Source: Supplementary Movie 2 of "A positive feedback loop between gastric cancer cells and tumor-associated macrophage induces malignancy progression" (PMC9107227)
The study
The authors examine signalling between human gastric cancer cells and macrophages, including how the chemokine CXCL8 (IL-8) and its receptors CXCR1/2 bear on cancer cell behaviour in culture.

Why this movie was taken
It is part of the live-imaging migration assay. Human gastric cancer cells, either HGC-27 or NUGC3 (the file does not say which), were seeded on Matrigel-coated six-well plates. Three labelled panels: top left, Ctrl (control); top right, CXCL8 (recombinant human CXCL8, 50 ng/ml); bottom left, CXCL8+Repertaxin (CXCL8 plus the CXCR1/2 inhibitor repertaxin, 50 µg/ml). The bottom right is empty. Images are phase contrast, with no fluorescent marker. The methods give one image every 10 min for 48 h, which fits the 289 frames; no clock is printed. Scale not given.

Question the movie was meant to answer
Do the movement and appearance of the cells over time differ between control, CXCL8, and CXCL8 plus repertaxin, and if so how?

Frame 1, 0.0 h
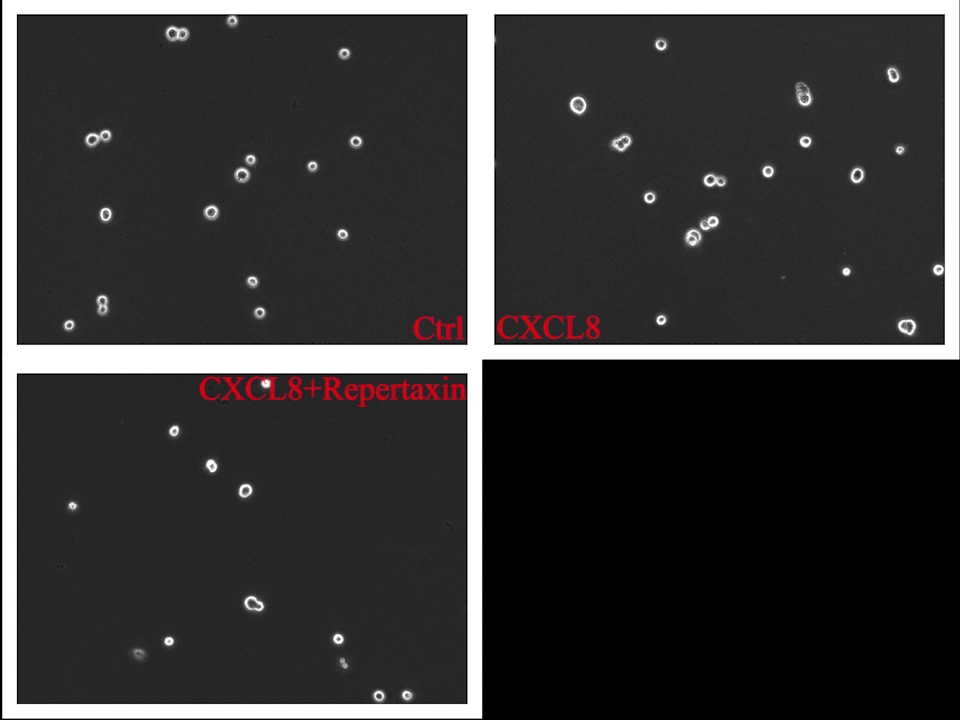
These human gastric cancer cells have just been seeded and have not yet spread on their Matrigel coat, a basement-membrane-like layer rich in laminin and collagen IV. To crawl, such cells normally grip the matrix through integrins, push out actin-driven protrusions and pull the rear forward by myosin contraction. CXCL8 can feed into this machinery: in other systems, CXCR1 and CXCR2 signal through Gi proteins to PI3K and Rac, promoting protrusion and motility. Repertaxin blocks both receptors allosterically, so the third condition tests whether any CXCL8 effect needs them. As CXCL8 is presumably mixed evenly in the medium, the assay should reveal faster or more persistent wandering rather than movement up a gradient.

In all three conditions nearly every cell is a compact sphere with a bright phase halo and no visible lamellipodium, so shape does not yet separate the treatments. Some cells sit as pairs or small clumps, probably incompletely dissociated or settled together, though recent division is possible. A few grainy or faint bodies, in the CXCL8 and repertaxin fields, may be damaged cells. The repertaxin field starts with fewer cells, which matters for later comparisons of crowding or number. A single frame says nothing about movement.

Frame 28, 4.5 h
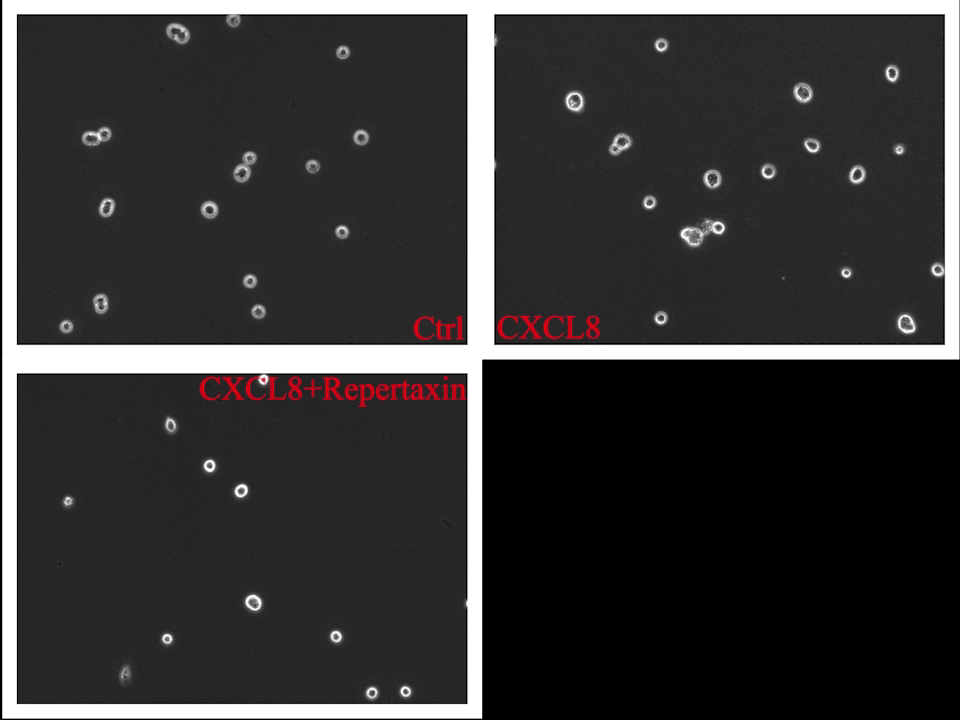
Over these first hours the cells contact and tighten against one another rather than crawl. Touching partners pull into a shared rounded outline in all three conditions: two pairs in CXCL8, the central doublet with repertaxin and, less completely, the uppermost control pair. Cadherin adhesion plus cortical actomyosin tension probably drives this compaction, although one cell climbing over, engulfing or fusing with its partner would look similar. Because it also occurs in control and with repertaxin, it does not appear to require CXCL8–CXCR1/2 signalling. One CXCL8 body turns lobed from about 1.8 h and is a single oval again by 4.5 h, so a smooth outline can hide more than one cell.

Single cells stay rounded and almost in place, with no broad lamellipodia, so traction on the Matrigel is still weak and no motility difference has emerged. Control halos soften as outlines widen, suggesting slight flattening, though a focus change could contribute. One CXCL8 cell becomes slightly wedge-shaped, an early sign of polarity at most. With repertaxin, the faint body stretches into a flat taper by 3.0 h and shifts by about its own length, so it is probably an attached cell; the small grainy one disappears, as loosely held, damaged material would.

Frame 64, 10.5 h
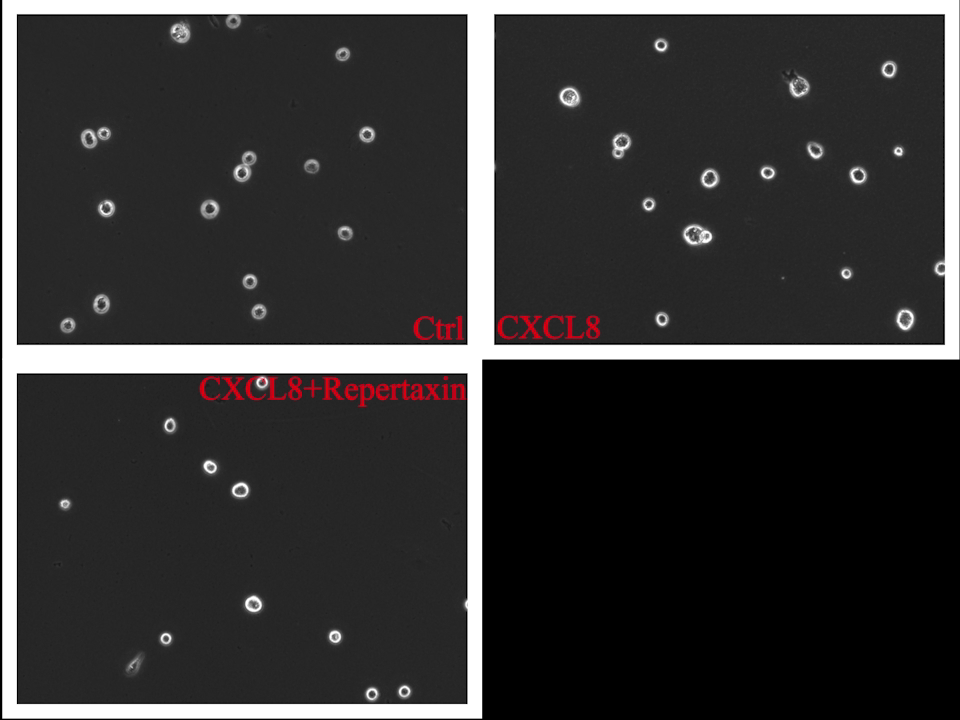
The first convincing protrusion in the CXCL8 field appears late in this interval: one large clump, rounded until about 8.5 h and formed from a touching pair, pushes a thin, low-halo extension out from one side from about 9.2 h. Probably integrin grip on the Matrigel now lets actin polymerisation advance a flat edge. One event cannot be credited to CXCL8, because most cells there remain round and nearly stationary, as in control.

With repertaxin, the flat tapered cell persists, shortening by 8.5 h and drawing out into a longer spindle by 10.5 h, so CXCR1/2 blockade does not prevent all spreading.

Compaction continues in control, where the uppermost and lower pairs become single rounded outlines by about 8.5 h. In the central CXCL8 cluster, the grainy body vanishes within about 20 min near 7 h, so it was probably a dead or dying cell that detached or broke up, although its neighbour could have taken it in. The small neighbour then closes the gap and overlaps the larger body; adhesive pulling or limited crawling could explain this.

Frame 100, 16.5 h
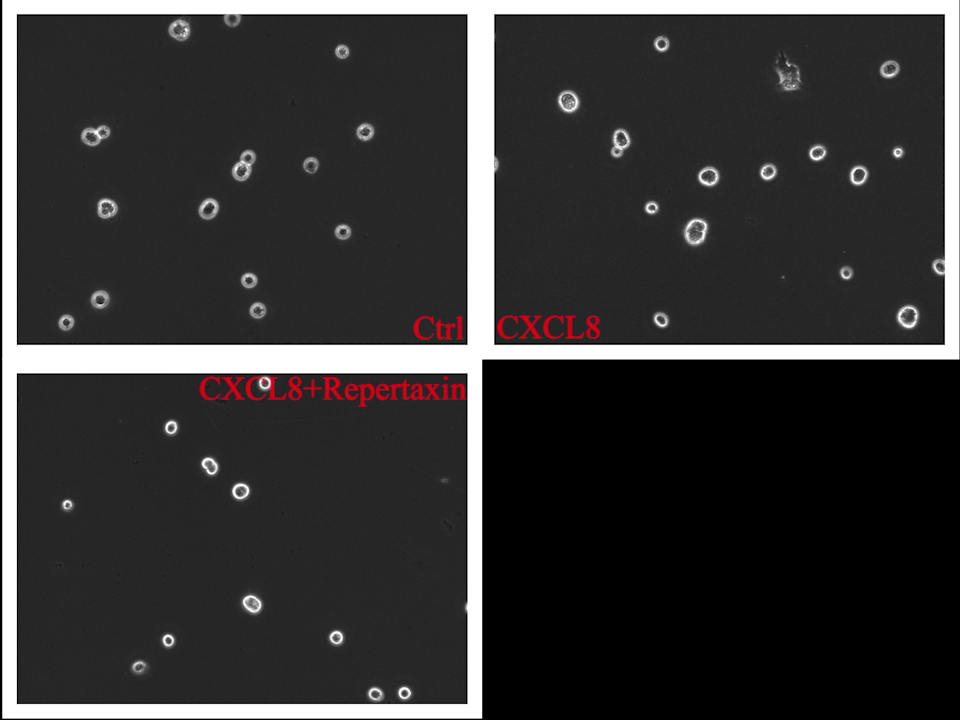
The CXCL8 clump that had begun protruding now spreads along most of its body. Its extension widens and narrows by turns until about 13.5 h while the body stays rounded; from 14.5 to 16.5 h the body flattens too, loses most of its halo and shifts toward the protruding side by less than its own width. Stronger matrix grip with actin-driven edge advance probably underlies this, but it remains a single case among round, nearly stationary neighbours.

A round control cell divides: it is a smooth sphere at 12.5 h, two equal lobes with a clear cleft at 12.7 h, and one outline again by 14.2 h. Cytokinesis explains so sudden and even a split better than blebbing or shuffling, and the daughters then compact as touching pairs did, so one outline need not mean one cell.

With repertaxin, the spindle shortens and rounds up by about 13.5 h and stays compact. It may have lost adhesion or become stressed; blocked CXCR1/2 is possible, but one cell cannot show it. In the central CXCL8 cluster, the small cell merges into one outline by about 13.0 h, which later elongates with a notch. A control and a repertaxin body also become notched near 16.5 h, by division or rearrangement within small groups.

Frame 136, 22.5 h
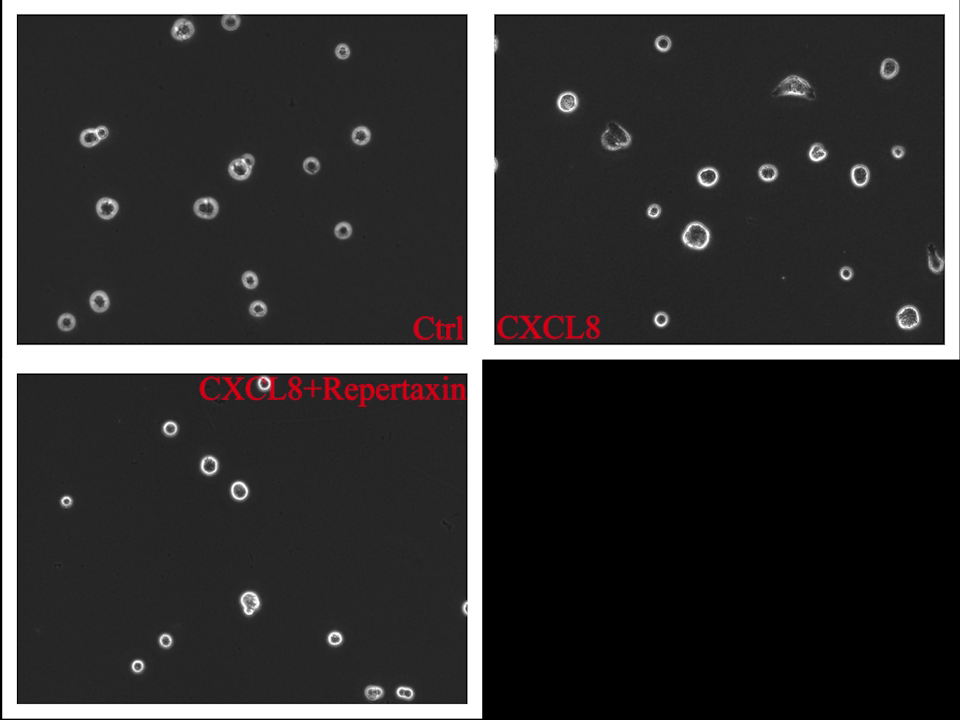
The CXCL8 field now has three spread cells or clumps, while control and repertaxin cells stay rounded and almost in place. This is the first visible hint of a treatment difference. The original spreader elongates, becomes pronged, pulls into a body with one tail at 20.5–21.5 h, and ends as a crescent with a smooth, arched edge. It moves little overall, so its protrusions are changing faster than it migrates, probably as actin-driven advance alternates with myosin contraction and adhesion release. The left-hand doublet flattens abruptly from about 21.5 h, and a cell at the field's edge extends by 22.5 h. CXCR1/2 signalling could promote this, but three events in one field cannot establish it.

Cells under repertaxin keep dividing although they do not spread. Two small round cells split into two equal lobes at about 18.2 and 18.8 h, and a third becomes lobed at 21.7 h, probably dividing too. The daughters draw back toward one outline within about an hour, and the first pair reopens several times. Blockade has therefore not stopped proliferation, and these rounded cells are alive. In control, the notched body rounds up again and the small member of the central pair is drawn onto its larger neighbour.

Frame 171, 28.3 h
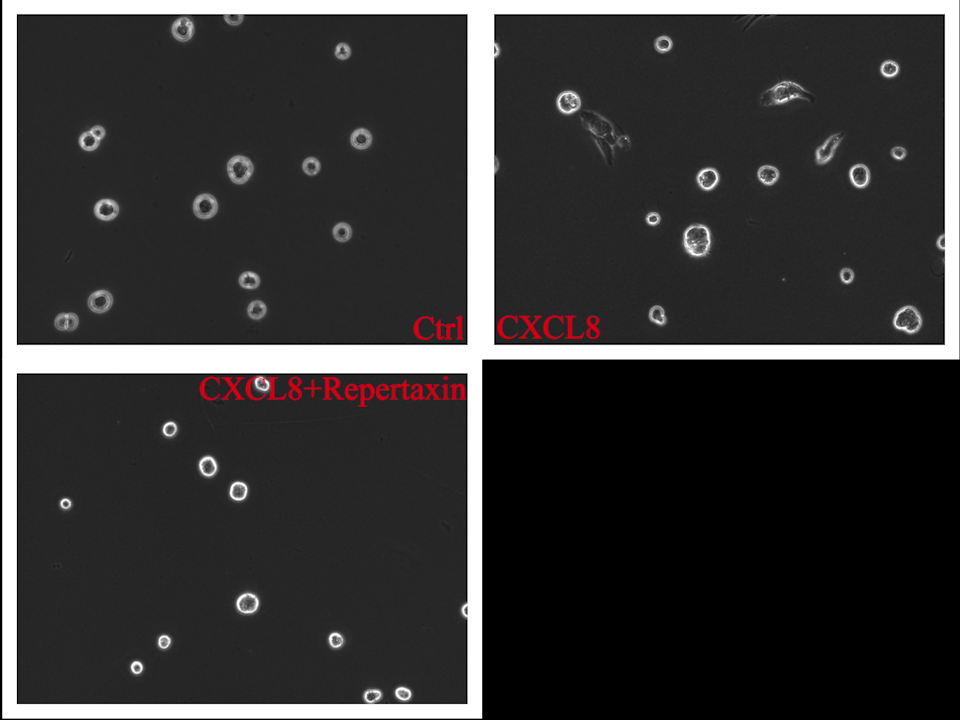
The CXCL8 cells keep switching between gripping the matrix and letting go, so spreading there is sustained but reversible. The original spreader extends several pointed processes from about 24.5 h, then pulls back into an arched body by 28.3 h with almost no net travel. Opposing adhesions probably put it in a tug-of-war that actomyosin contraction resolves only briefly. The left-hand doublet fans into long prongs, one reaching toward a rounded neighbour. A third cell, round until about 25.5 h and lobed at 26.0 h, becomes wedge-shaped and then a spindle, while the cell at the side edge rounds up again by about 25 h. A thin process also enters from the upper edge, probably from another spread cell.

Control and repertaxin cells remain round and nearly stationary, strengthening the hint that CXCR1/2 signalling favours spreading, though this is still one field each. Division continues in every condition: a small CXCL8 cell splits evenly at 22.8 h, the rounded former repertaxin spindle at about 27.1 h and a control cell at 28.2 h. The spindle's earlier rounding was therefore not death. The central control pair becomes one outline by about 23 h, the largest body in that field.

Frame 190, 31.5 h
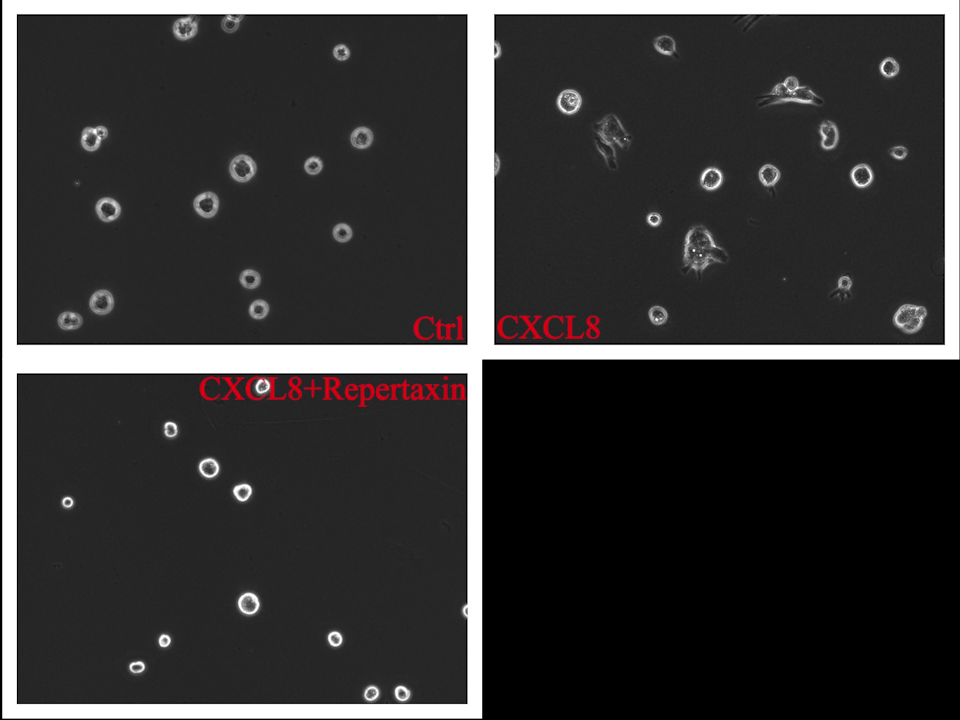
Protrusion now spreads through the CXCL8 population instead of staying with a few early cells. The central cluster, compact for hours, pushes out one flat lobe by 30.0 h, adds shorter prongs by 31.0 h and flattens by 31.5 h, so matrix grip is probably overcoming the cortical tension that kept it round. A small cell further toward the lower edge grows one process from about 29 h that becomes several by 30.5 h. Two other round cells extend short processes by 31.5 h, but their bodies barely move, so they are probing more than migrating.

Spreading still reverses: the spindle shortens into a notched, rounded cell, and the left-hand doublet draws back from its neighbour. A small round body emerges on the original spreader at 31.0 h, perhaps a clump member, a cell rounding for mitosis or a large bleb.

With repertaxin, cells show no protrusions, which fits CXCR1/2 dependence, yet they still divide: an upper cell pinches into two equal lobes joined by a thin waist at 30.7 h and is one outline by about 31.8 h. A round CXCL8 cell splits briefly at 29.3 h. Control cells mostly stay round, though one at the upper edge, partly out of view, becomes elongated by 31.5 h.

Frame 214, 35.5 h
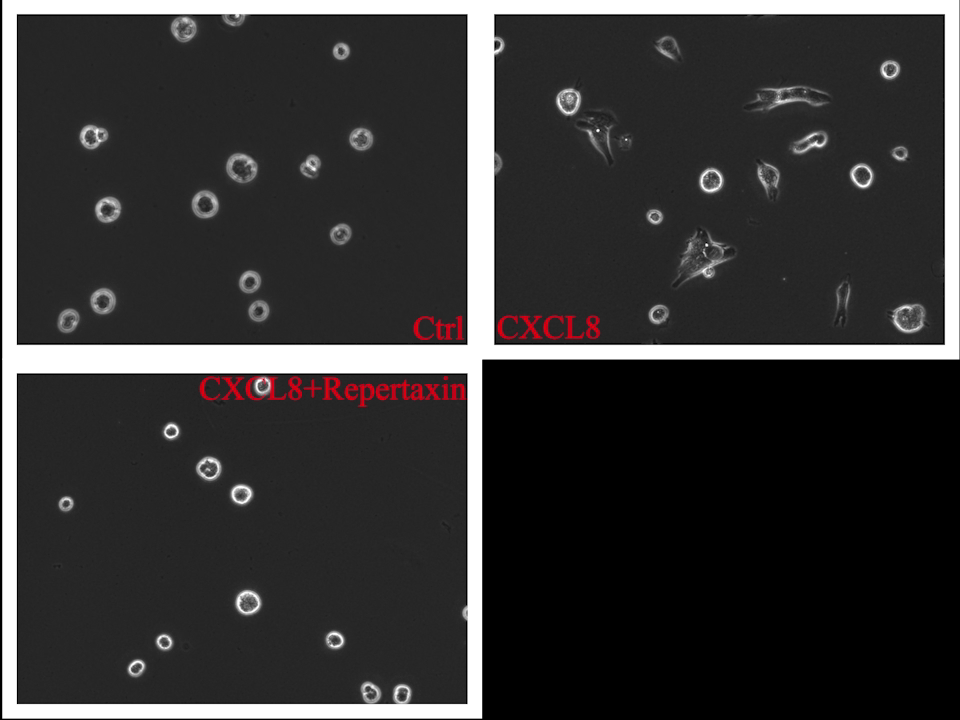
Several CXCL8 cells now pass from probing to sustained polarity, organising scattered protrusions along one axis. The small many-pronged cell near the lower edge draws its round body into its processes by about 33 h, stays a lengthening spindle and shifts by nearly one of its starting diameters, the clearest crawling so far. The cell that had put down one short process becomes a teardrop, then a spindle by 35.5 h, with little shift. Local Rac-driven actin growth and myosin contraction probably now reinforce opposite ends. The central cluster stretches into a triangle, its longest prong established by 33.5 h.

Spreading still cycles: the notched cell rounds by 32.8 h and re-elongates from 34.2 h, while the left-hand doublet contracts, leaves a small grainy body beside it, and re-fans from 34.8 h. The original spreader carries its round body to one end and flattens it away by 34.2 h; whether that was a bleb, a clump member or a daughter stays open.

Control and repertaxin cells remain round, and the elongated control cell at the upper edge does not stay extended. One control cell splits abruptly into two bodies between 35.3 and 35.5 h, most likely by dividing, so failure to spread does not mean inactivity.

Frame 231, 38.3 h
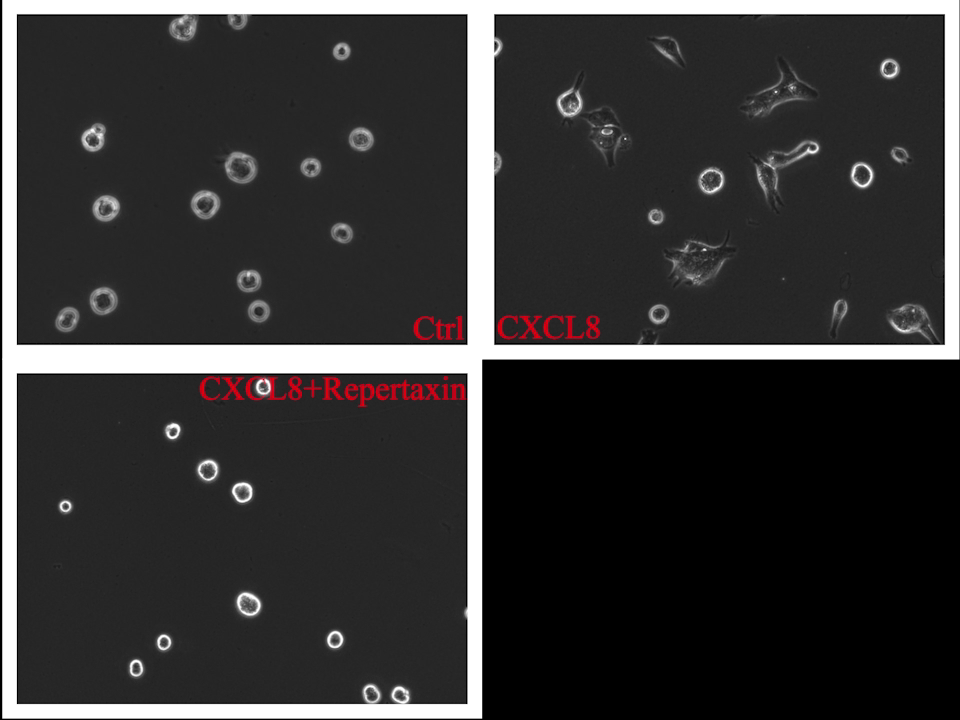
The CXCL8 cells keep recruiting round neighbours into protrusion, and spread cells now touch. The large rounded clump near the lower corner, only spiked at 35.5 h, breaks symmetry by about 36.5 h and has a long process by 38.3 h. A round cell beside the left-hand doublet lengthens one process, short at 35.5 h and prominent by 37 h. The notched cell lengthens and meets the nearby teardrop-shaped cell by 37.0 h; they stay joined, its far end pinched into a bulb, so adhesion may be holding them, though chance contact is possible.

Most established spreaders re-aim more than travel. The original one adds a side process by 37.0 h and becomes three-pronged, while the central cluster withdraws its longest prong by 36.5 h and flattens with several shorter ones, suggesting competing actin-driven fronts. The small spindle near the lower edge is the exception and crawls on.

With repertaxin, cells stay round or lobed. The largest control body, formed from two touching cells, sends out a faint fringe from about 37.5 h that persists to 38.3 h, the first lasting control protrusion and independent of added CXCL8. The control daughters close into one outline by 36.5 h, as touching pairs do, so this does not count against division.

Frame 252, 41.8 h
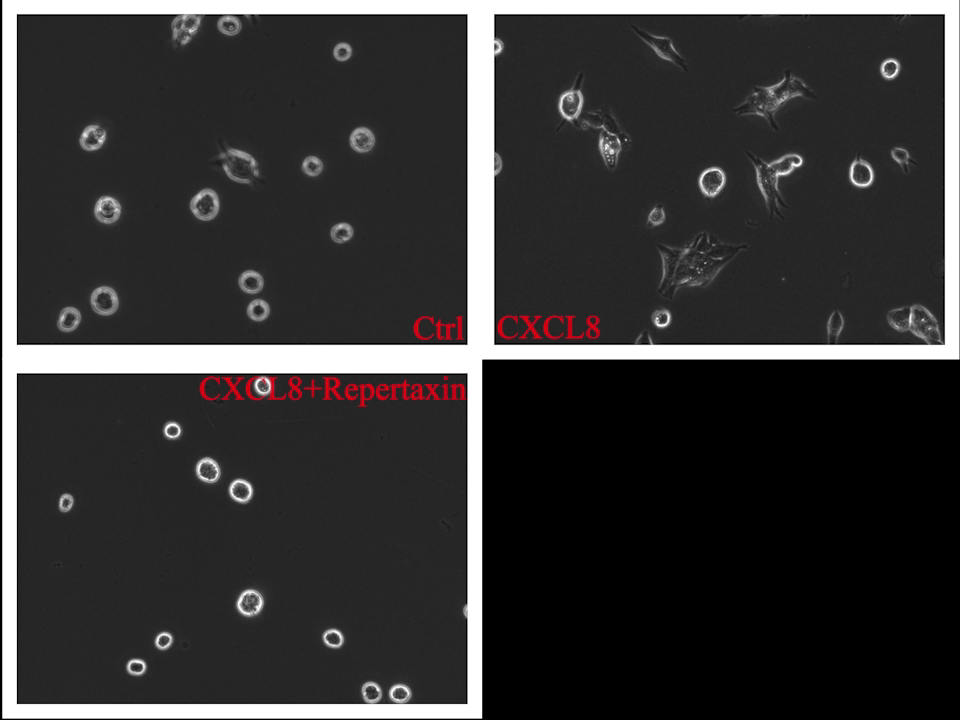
A control clump now spreads without added CXCL8, so the chemokine is more likely to hasten or amplify spreading than to be strictly required. The largest control body, already fringed, flattens from about 40.0 h and is a pronged spindle by 41.8 h, while the uppermost clump becomes irregular. Endogenous CXCL8 could contribute, as could slow integrin engagement. The repertaxin cells still do not protrude, which fits receptor dependence but also off-target suppression. They do divide: a small one splits into two equal lobes at about 41.0 h and compacts to a single oval by 41.8 h, and a body whose founder split at 18.8 h turns three-lobed at 40.5 h, perhaps as its daughters divide about a cycle later.

In CXCL8, the central cluster flattens into a many-cornered sheet with internal boundaries from about 40.7 h, and the lower-corner clump shows a boundary by 41.8 h, supporting multicellular groups loosening as they spread. The original spreader draws in and then re-extends several corners. The bulb-ended cell curls toward its attached partner. The left-hand doublet's lower body, which held one large bright inclusion at 38.3 h, narrows and contains several vacuole-like ones by 41.3 h, possibly from fluid uptake or stress.

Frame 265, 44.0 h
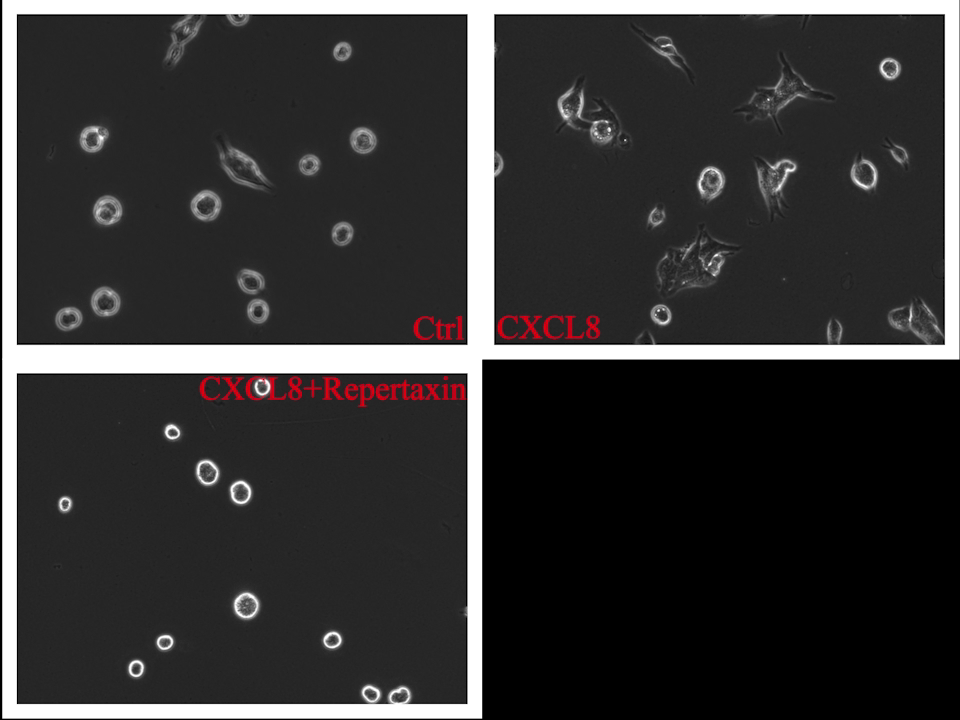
Control cells now spread in larger numbers, reinforcing the view that CXCL8 advances or amplifies a spreading programme these cells can start without it. The uppermost control clump stretches into a long, pronged shape by 44.0 h, the central spindle lengthens, and one of two neighbouring cells near the lower edge becomes pointed. Slow integrin engagement or endogenous chemokine could explain this. All fully visible repertaxin cells stay round and only change outline, so the blocked condition falls below control, consistent with inhibition of endogenous CXCR1/2 signalling or with partial toxicity. One repertaxin cell cut by the side edge, however, pushes out a short, low-halo process from about 43.5 h, so blockade delays or reduces protrusion rather than abolishing it.

In CXCL8, another round cell grows points from about 43.0 h, and the original spreader slims as its prongs lengthen. The left-hand doublet divides its behaviour: the upper body tapers, while the vacuolated lower body rounds by 43.7–44.0 h, probably through lost adhesion or stress. The bulb folds into several lobes at 43.0 h, then shrinks toward its partner, suggesting contraction with blebbing. A bright, raised region grows within the central cluster between 43.0 and 44.0 h, perhaps one member detaching or being squeezed upward.

